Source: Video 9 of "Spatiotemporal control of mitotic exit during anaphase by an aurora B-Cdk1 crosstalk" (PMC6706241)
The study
The authors film dividing Drosophila and human cells in culture, plus fly follicle cells and mouse oocytes, and use drugs, RNAi and mutant proteins to test what Cyclin B1, its kinase partner Cdk1 and the kinase Aurora B do late in mitosis.

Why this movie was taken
It belongs to a set in which cells treated with the proteasome inhibitor MG132 (20 µM) receive a second drug during anaphase. Here a Drosophila S2 cell, flattened on concanavalin A, gets the Cdk1 inhibitor RO3306 (10 µM) 50 min after anaphase onset. The addition is not marked in the two frames seen, and it is not stated whether clock zero is anaphase onset. Left panel: Cyclin B1-GFP (white), mCherry-α-tubulin (microtubules, green) and SiR-DNA (chromosomes, magenta). Right panel: one channel in inverted grey, probably Cyclin B1-GFP, though this is not stated. Spinning-disc confocal, 5 min between images; printed clock in h:min, 00:00 to 01:55. No scale bar is visible.

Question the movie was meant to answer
What happens to the chromosomes, microtubules and Cyclin B1 signal before and after Cdk1 is inhibited in an MG132-treated cell in anaphase?

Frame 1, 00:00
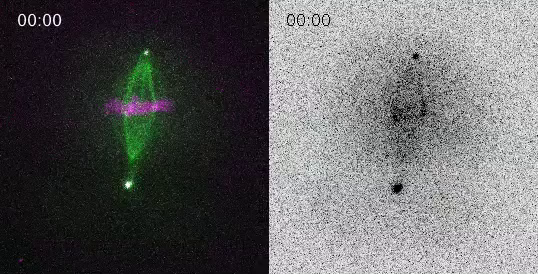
This Drosophila S2 cell is in metaphase: its chromosomes lie in a single plate midway along a bipolar spindle, with no visible separation of sister chromatids. Cyclin B1 is abundant. It fills the cytoplasm, is about twice as concentrated in the spindle region with the densest patches beside the plate, and sits in two spots at the poles, almost certainly the centrosomes. These spots match in both panels, which supports reading the single channel as Cyclin B1-GFP. One centrosome sits well beyond its focused spindle pole, joined by a thin strand of microtubules, so pole focusing here probably does not depend on tight centrosome attachment.

Cyclin B1 activates Cdk1, which keeps chromosomes condensed and the spindle in its mitotic form. Normally the APC/C tags securin and Cyclin B1 for the proteasome; securin loss frees separase to cut cohesin, and falling Cdk1 activity lets phosphatases reverse mitotic phosphorylation, so the central spindle assembles and nuclei re-form. MG132 blocks that proteolysis, and this frame cannot show whether it is already acting. If Cyclin B1 persists after the sisters part, RO3306 will test whether remaining Cdk1 activity, rather than another undegraded protein, holds back exit.

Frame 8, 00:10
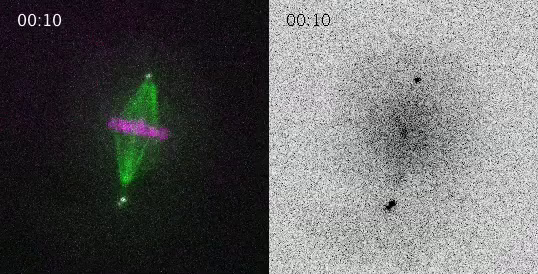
The cell is still holding in metaphase: the sisters remain in one plate and the spindle keeps its bipolar form at nearly the same length, swinging slightly with the plate. Cohesin is therefore probably still largely intact, and clock zero was not anaphase onset.

Cyclin B1 is already falling. Its concentration around the spindle and beside the plate drops by roughly a sixth in ten minutes, and the surrounding cytoplasm pales with it, while both centrosomal spots stay bright. In other cells, Mad1 holds Cyclin B1 at unattached kinetochores, and Cyclin B1 is lost there as microtubules attach (PMC6446853); that could explain fewer patches beside the plate, but not a loss shared by the cytoplasm. APC/C-driven destruction that MG132 has not yet stopped fits better. Bleaching is a weaker explanation, because undividing neighbours in a companion movie filmed at the same interval do not fade; focus could still contribute. With so much Cyclin B1 left, Cdk1 activity is presumably still high, enough to keep the mitotic state. The staying plate could reflect a checkpoint only just satisfied or securin not yet low enough to free separase.

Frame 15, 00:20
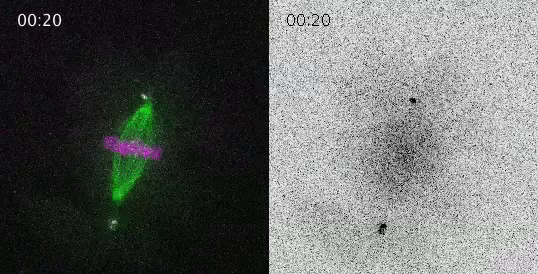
The cell is still in metaphase. Sister chromatids stay in one tight plate, and the spindle keeps its bipolar shape and length while rocking slightly and shifting along with the cell's Cyclin B1 haze. Balanced kinetochore pulling against intact cohesin would give this steady state. Sisters have not parted, so separase has probably not yet been released in any decisive way.

Cyclin B1 remains bright at both centrosomes, but the diffuse pool looks somewhat paler than at 00:10. That could be the start of APC/C-driven destruction, slowed or not by MG132, but bleaching or a focus change would look the same. A broad concentration still surrounds the spindle, so the earlier fading there was incomplete.

The farther centrosome resolves as two close Cyclin B1 spots, probably a centriole pair or two small centrosomes. Its microtubule link to the pole is now hard to see, yet the pole stays focused, which strengthens the idea that motors and crosslinkers can gather minus ends without a tightly attached centrosome.

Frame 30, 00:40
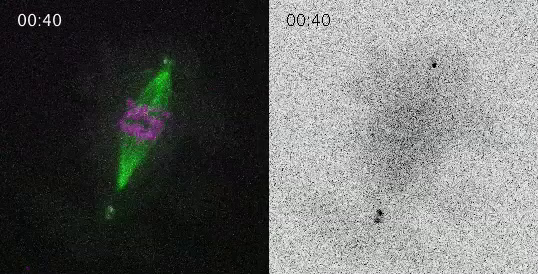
The cell enters anaphase late in this interval. The sisters still share one plate at 00:30, the plate is narrower at 00:35, and by 00:40 it has split into two ragged chromatid groups, still close together and linked in places. So nearly complete a split along the plate suggests that separase has cut most of the cohesin, so enough securin was probably lost before MG132 acted fully. Cohesion fatigue, in which spindle pulling tears sisters apart, fits less well: in arrested human cells it parts some sisters while others stay paired at the equator (PMC3149067).

The centrosomes move apart by nearly a quarter, most of it before the split. The half-spindles remain bright, with no central spindle yet.

Cyclin B1 keeps draining from the cell. Its concentration around the spindle is about a third lower than at 00:20 and about half that at 00:00, while both centrosomes stay bright. This steady fall before the split also argues that APC/C was working. Yet much Cyclin B1 remains as the sisters part, so Cdk1 is probably still partly active. If the 50 min runs from this split, RO3306 arrives near 01:30.

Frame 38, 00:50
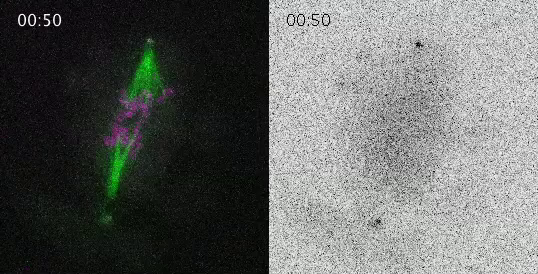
The cell now pulls its chromatids further apart, slowly and untidily. At 00:45 the groups are clumped together again and no farther apart than at 00:40. By 00:50 two ragged groups lie clearly apart, with chromatin strands between them and stragglers trailing off each.

The spindle lengthens by roughly 13%, while the chromosome-to-pole distance shortens little, and only on the side of the detached centrosome. Spindle elongation, probably sliding driven by kinesin-5, therefore seems to do most of the separating. The half-spindles stay bright and no dense central spindle forms between the groups.

Cyclin B1 persists as cytoplasmic haze and at both centrosomes, though the farther pair looks fainter, perhaps from focus. Its earlier steep fall has nearly stopped: the haze loses less than a tenth over these ten minutes. That is what MG132 should do once it blocks the proteasome, and it leaves the cell with roughly half of its starting level. In other cells, stable Cyclin B gives slow, disorderly anaphase without a proper midzone, which fits residual Cdk1 activity here. The raggedness leaves cohesion fatigue possible, but the preceding Cyclin B1 loss makes separase release more likely.

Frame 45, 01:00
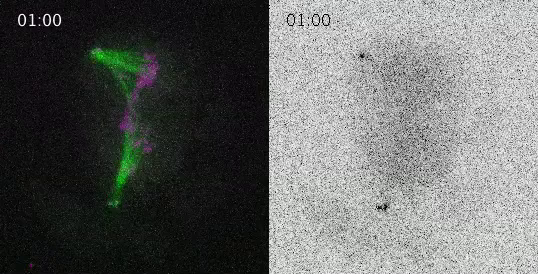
The cell's anaphase is becoming mechanically disordered. By 00:55 the chromatids are strung out between the two half-spindles, and by 01:00 the half-spindle at the closely attached centrosome has swung to a steep angle, carrying most of the visible chromatin to one side. Its fibres keep about the same length, so swinging, rather than anaphase A, widens the gap between the groups while the centrosomes draw roughly 15% closer. Only a thin microtubule strand and a chromatin bridge join the halves. Without a dense, cross-linked central spindle, probably nothing keeps them aligned against motor or cortical pulling, though a tilt in depth could exaggerate the bend.

The lagging chromatin and uneven groups fit unstable attachments under residual Cdk1 activity, but also cohesion fatigue.

The detached centrosome nearly rejoins its pole. Its paired Cyclin B1 spots are sharp again, so their earlier faintness was probably focus. Cytoplasmic Cyclin B1 shows no clear loss, consistent with blocked proteolysis; the cell shows no sign of exit.

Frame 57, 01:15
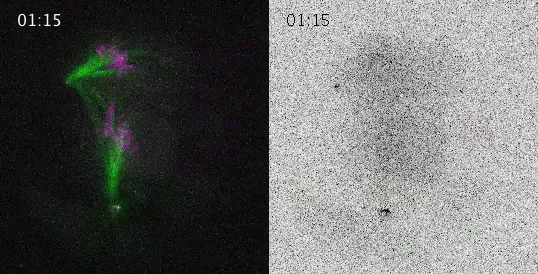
The cell completes a crude separation of its sisters but stays in a mitotic state. The chromatin bridge is still stretched between the groups at 01:05. By 01:10 it has parted, leaving a rod-like chromosome arm trailing from the group nearer the detached centrosome. The groups are now of similar size, so the unevenness noted at 01:00 was partly that unresolved bridge.

The tilted half-spindle keeps swinging and its fibres splay, while the centrosomes draw about 10% closer. Chromosome-to-pole distances hardly change, so half-spindle rotation, not anaphase A, still does the separating. Thin microtubules run from the tilted pole to the opposite chromatids; these may be leftover interpolar fibres or new attachments, which remaining Cdk1 and Aurora B activity could favour.

Cyclin B1 remains in the cytoplasm and at both centrosomes; the tilted pole's spot dims and recovers, probably with focus. The chromatids stay condensed, with no dense midzone or furrow, consistent with Cdk1 still active before the expected RO3306 addition.

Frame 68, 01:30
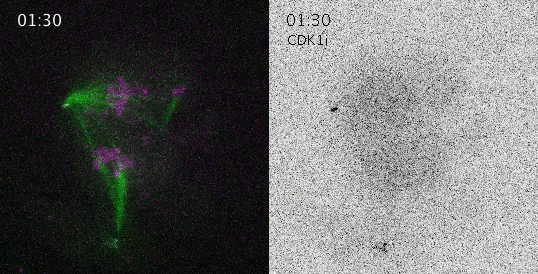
The cell reaches drug addition still in mitosis. "CDK1i" appears at 01:30, fifty minutes after the 00:40 split, which places anaphase onset there. This first labelled image shows no exit response: chromatids remain condensed, and Cyclin B1 persists in the cytoplasm and at both centrosomes, so it serves as the baseline. The haze has held almost level since about 01:00, consistent with blocked proteolysis.

Before the label, the chromatids were still being rearranged. The two main groups first move apart by about a quarter, to 01:20, with a piece of chromatin stranded between them; the haze then has a paler band between the groups, so it probably follows the two half-spindles. The tilted half-spindle then swings partly back, and by 01:30 the groups are about 15% closer than at 01:15. The group nearer the detached centrosome moves farther from it, perhaps pulled along the microtubule bundle from the opposite pole. One chromatid separates beyond the tilted group, carrying a microtubule bundle with no visible centrosome. Kinetochores can drive microtubule formation in S2 cells (PMC9323100), so it is probably a kinetochore fibre, though a severed one is possible. Such unstable linkage fits persistent Cdk1 and Aurora B activity.

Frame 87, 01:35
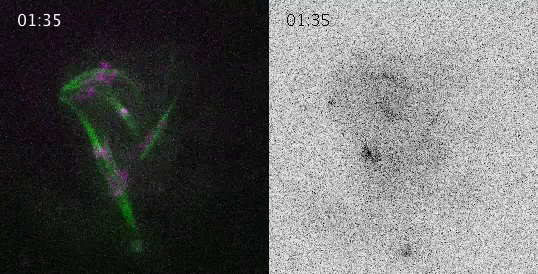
Within five minutes of Cdk1 inhibition, the cell abruptly rebuilds its spindle, far faster than in the preceding arrest. The broad half-spindle fibres become long, narrow bundles: one now runs strongly from the tilted pole to the opposite chromatids, another arcs past its own group, and two more carry isolated chromatin. The centrosomes move about 15% farther apart, so sliding within the new bundles may already be pushing the halves apart. With Cdk1 off, phosphatases probably release PRC1-family crosslinkers and kinesins to bundle microtubules, although no single midzone forms.

The main groups loosen into smaller, paler pieces, some nearer their poles, consistent with delayed poleward movement and perhaps early decondensation. Others remain stranded on the bundles.

Cyclin B1 dims sharply at the tilted pole's centrosome and stays blurred at the other, while a new patch appears where the strongest bundle meets chromatin, with fainter ones near other chromatin. The cytoplasmic haze is undiminished, so this looks like relocation rather than bulk destruction, though a focus shift at drug addition could contribute. Exit thus seems to start with Cyclin B1 still present, pointing to Cdk1 activity as the brake.

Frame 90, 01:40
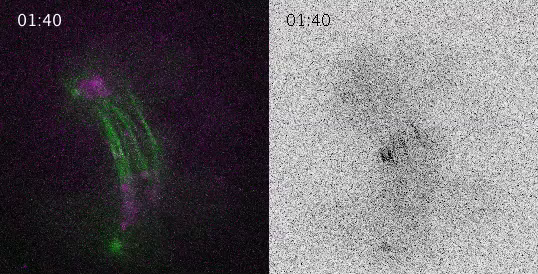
Ten minutes after Cdk1 inhibition, the cell carries out the orderly anaphase it could not manage for fifty minutes. Its scattered bundles are now parallel arrays between two chromatid groups, a true central spindle.

One group gathers beside its centrosome, and the other, still ragged, moves toward the detached one. The gap between groups widens by roughly 30% while the centrosomes draw slightly closer, and the bright half-spindle fibres on both sides disappear. This is anaphase A, probably through kinetochore-fibre depolymerization. Losing Cdk1 activity presumably allows dephosphorylation to stabilize attachments and activate midzone crosslinkers.

Cyclin B1 now forms a row of patches across the middle of the bundles, so the 01:35 patch was probably a forming microtubule overlap rather than a chromatin site. It may follow Aurora B, which moves to the midzone when Cdk1 falls, but Aurora B is unlabelled here. The centrosomal spots fade without any measurable fall in total Cyclin B1, consistent with relocation. The haze, until now concentrated around the spindle, spreads into the cytoplasm beyond the ragged group and narrows beside the row of patches. That indentation is perhaps the first sign of furrowing, though cell edges are not labelled.

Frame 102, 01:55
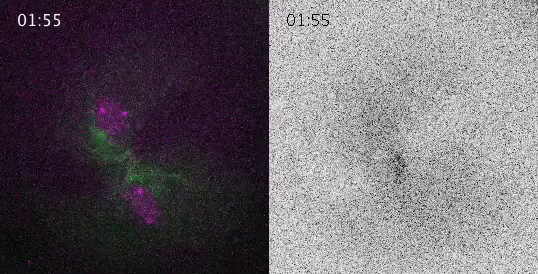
Over the next fifteen minutes, the cell passes through telophase and appears to divide, although much Cyclin B1 remains. By 01:45 its parallel microtubule arrays have drawn into one narrow bundle, and the ragged chromatids have gathered into two compact masses. The bundle then pinches to a midbody-like waist while microtubules splay on either side. The cytoplasmic haze narrows there into two lobes, so a contractile ring has probably squeezed the central spindle.

The chromatin masses expand into smoother ovals with a few bright foci, probably heterochromatin, indicating decondensation and likely nuclear reassembly. They come about 20% closer as the bundle shortens, so poleward separation is over.

Cyclin B1's row of patches collapses into a single cluster at the waist, then shrinks and pales; centrosomal spots are no longer visible. This tracks the compacting overlap, and Aurora B is still only a candidate for recruiting it. Total Cyclin B1 signal, now spread through both lobes, is no lower than at 01:30, so any true loss is small. In this cell, inhibiting Cdk1 apparently suffices for exit without bulk Cyclin B1 destruction. A companion cell in MG132 alone stays in mitosis for hours, so elapsed time does not explain the exit, though off-target drug effects remain possible.

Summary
Cyclin B1-Cdk1 keeps a cell mitotic. Normally, proteasomal destruction of Cyclin B1 lets phosphatases reverse that state as the sisters part. Here the cell held one metaphase plate until 00:30 and split its sisters by 00:40, probably because separase had been released; cohesion fatigue is less likely. Cyclin B1 around the spindle fell steadily to about half by 00:40, then almost levelled off, as expected once MG132 blocked the proteasome; the centrosomal spots persisted. For the next 50 min the cell made only a disordered anaphase. Chromatin bridged and lagged, one half-spindle swung (01:00), chromatids stayed condensed, and no dense central spindle or furrow formed.

After RO3306 (label at 01:30), microtubules had formed long bundles by 01:35. By 01:40 the chromatids were in two groups flanking parallel bundles, with Cyclin B1 patches across the middle. From 01:45 to 01:55 the bundles compacted to a midbody-like waist, the cytoplasm appeared to constrict, and chromatin became smooth ovals, suggesting decondensation and nuclear reassembly. Cyclin B1 gathered at the waist, then paled there, while its haze spread through both lobes.

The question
The movie answers the descriptive question clearly for this cell. Before inhibition, chromatids separate raggedly and stay condensed, half-spindles stay bright but become misaligned, and about half of the Cyclin B1 haze persists (00:40–01:30). Afterwards, microtubules bundle (01:35), chromatids separate more cleanly around a central spindle (01:40), and the cell enters telophase with apparent furrowing (01:45–01:55). Cyclin B1 leaves the centrosomes for the midzone, while its total signal does not measurably fall.

The causal answer is fairly strong. Companion S2 cells in MG132 also tilt their half-spindles, but without RO3306 they regroup their chromatids into a plate and stay condensed for hours, even when an Aurora B inhibitor is added during anaphase. A human cell given a Cdk1 inhibitor in MG132 also exits, though its chromatin parts less cleanly. Residual Cdk1 activity is therefore the likely brake. What is missing is a direct measure of Cdk1 activity and a test of RO3306's other targets, and each movie shows one cell. Bleaching is unlikely to explain the early Cyclin B1 fall, since neighbours in the MG132-only movie do not fade, but focus and noise limit precision.

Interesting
1. Cyclin B1 collects at the midzone after Cdk1 inhibition (01:35–01:55). It may bind the microtubule overlap or an Aurora B-containing complex there. I am fairly sure of the relocation, but not of its partner. Co-image Aurora B and a PRC1-family crosslinker, then inhibit or deplete each, with a GFP-only control.

2. The disordered spindle recovers within ten minutes of Cdk1 inhibition, so its parts probably remained competent and attachments could still be corrected. The recovery is clear; the mechanism is uncertain. Since Aurora B inhibition alone does not release a companion cell, add the Aurora B inhibitor before or together with RO3306 while tracking kinetochores. Cohesin cleavage reporters would test for cohesion fatigue.

3. One pole stays focused while its centrosome lies well away from it (00:00–00:40), and later a chromatid carries a bundle with no visible centrosome. Motors may gather minus ends locally. I am confident of the detachment, less so of the bundle's origin. Deplete Ncd, dynein or centrosomes while imaging kinetochores and microtubule plus ends.

